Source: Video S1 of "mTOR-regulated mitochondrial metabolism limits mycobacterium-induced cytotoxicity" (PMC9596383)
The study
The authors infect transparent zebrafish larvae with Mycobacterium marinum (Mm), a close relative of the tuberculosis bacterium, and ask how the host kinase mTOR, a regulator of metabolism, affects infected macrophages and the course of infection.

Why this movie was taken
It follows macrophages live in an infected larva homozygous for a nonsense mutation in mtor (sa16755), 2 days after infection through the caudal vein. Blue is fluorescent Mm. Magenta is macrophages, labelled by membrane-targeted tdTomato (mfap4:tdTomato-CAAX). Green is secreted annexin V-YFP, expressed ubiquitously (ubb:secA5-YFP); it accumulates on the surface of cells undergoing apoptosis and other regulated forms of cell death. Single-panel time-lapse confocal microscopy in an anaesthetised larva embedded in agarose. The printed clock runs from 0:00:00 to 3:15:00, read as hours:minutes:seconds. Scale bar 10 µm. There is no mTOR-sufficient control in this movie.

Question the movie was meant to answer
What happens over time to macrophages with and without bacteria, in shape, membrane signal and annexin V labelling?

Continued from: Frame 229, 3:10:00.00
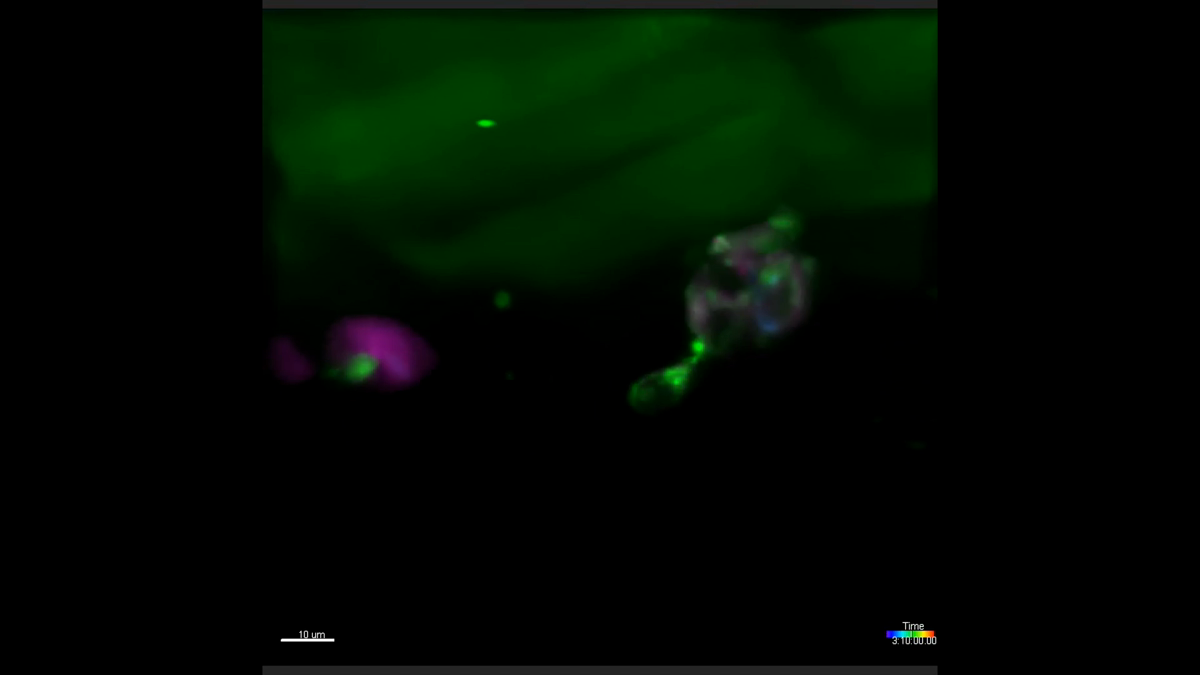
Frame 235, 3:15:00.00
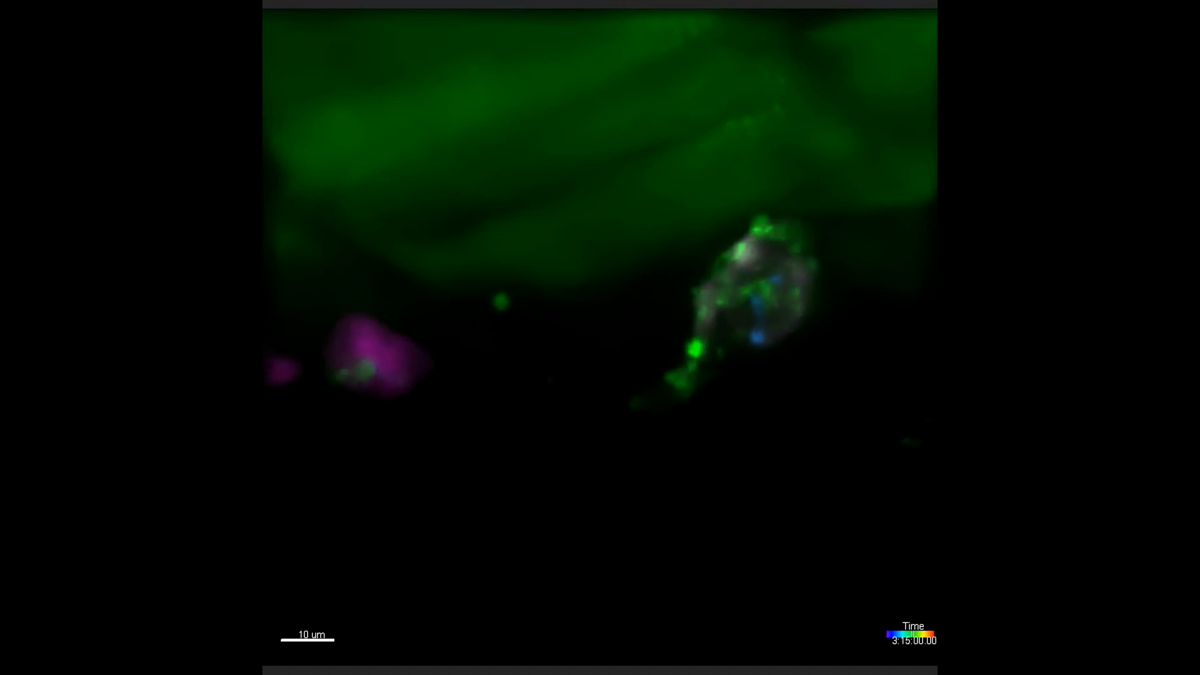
The dead macrophage is now a collapsed, leaky shell that still holds its bacteria. Over these five minutes the strands dividing its interior are largely lost, leaving one larger space within a thin sac, and its summed tdTomato is down to about a third of the level before buckling. Annexin V breaks into beads along the muscle-facing rim and a cluster inside, as expected if torn membrane reseals into small vesicles with phosphatidylserine accessible. The tethered vesicle shrinks to a tuft and faint tail, probably deflating, though it may be leaving the plane. Mm, brighter again, now forms a string of spots about 11 µm long, fitting bacteria loosened within the corpse and better placed in the plane; none is seen outside, and no macrophage arrives to clear it.

The mobile infected macrophage keeps strong tdTomato and a pointed front, while its annexin V patch shrinks to about a third of its 3:05 area and fragments, favouring debris over spreading exposure. The small tdTomato piece behind it stays separate.

Thus one infected macrophage lysed within about 20 minutes after hours of activity, another survived, and no macrophage without visible Mm was seen dying. Without a control, this cannot establish mTOR's role.

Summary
Macrophages crawl beside the trunk muscle, sampling debris and carrying Mm; survival depends on keeping the plasma membrane intact. Secreted annexin V reports when phosphatidylserine becomes accessible. For nearly three hours, macrophages in this mtor mutant behaved as living cells. Those without visible Mm crawled and changed shape, so actin still worked. One infected macrophage stayed anchored, cycling through protrusions and rounded pauses (such as 1:30), with strong tdTomato and annexin V mostly confined to one pole. A Mm-carrying macrophage entered at 1:45–1:50 and kept repolarising; faint Mm in the lower cell at 0:55 means it may be the same cell. Swings in tdTomato brightness that repeat every 20 minutes, opposite to the muscle signal, are probably focal and not biological.

The anchored cell's last rounded pause (2:30–2:50) gave no warning. At 2:55 it buckled and contracted about 15% in area as annexin V appeared over the surface opposite its old pole. By 3:00 it had swollen from about 19 to 23 µm (20 µm before buckling), lost about 40% of its tdTomato and opened a dark space; by 3:10 it was a lacy remnant, and by 3:15 a collapsed shell with Mm dispersed inside. The end was lytic. Apoptosis followed by secondary lysis is a leading explanation, since caspase-3/7 activation preceded membrane loss in other mTOR-deficient zebrafish macrophages [PMC12893048], but primary necrosis also fits. Caspases, mitochondria and ion control were not reported here.

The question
Partly answered. The anchored infected macrophage remained dynamic and tdTomato-bright, with only local annexin V, through 2:50. Between 2:55 and 3:15 it contracted, swelled, ruptured, lost about two thirds of its tdTomato and became annexin V-positive along its rim and inside. Annexin V labelling spread while about three quarters of tdTomato remained. Macrophages without visible Mm kept changing shape and tdTomato, with at most annexin V puncta or transient caps; none was seen dying, but they were followed only briefly, and at least one may have carried Mm out of plane. Mm alone did not predict death, since the mobile infected cell kept its tdTomato through 3:15, even with bright annexin V patches at 1:45 and 3:05 that shrank within minutes. One death and no mTOR-sufficient control cannot establish rates or the role of infection or mTOR.

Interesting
1. At 2:55 the cell contracted under an annexin V cap before it swelled. This order could mean apoptosis with secondary lysis, or necrosis with early phosphatidylserine exposure. Moderate confidence in the order, low in the pathway. Test: a macrophage caspase-3/7 reporter with a mitochondrial potential dye and a membrane-impermeant dye, imaged every 30 seconds.

2. The beaded strand and tethered vesicle arose at the pole that had held annexin V for hours, while the new cap formed opposite. The pole may have been a weak or repairing site, or simply held stuck debris. Low confidence. Test: image a calcium sensor and ESCRT-III repair reporter alongside annexin V, with dead-cell debris separately labelled.

3. The free annexin V-positive particle stayed uncollected from 0:50 to 3:15. Macrophages came within about 4 µm only at 1:00–1:05 and were otherwise at least 12 µm away, so lack of contact may explain this better than impaired clearance. Low confidence. Test: measure uptake per contact in mutant and wild-type siblings, using three-dimensional tracking.

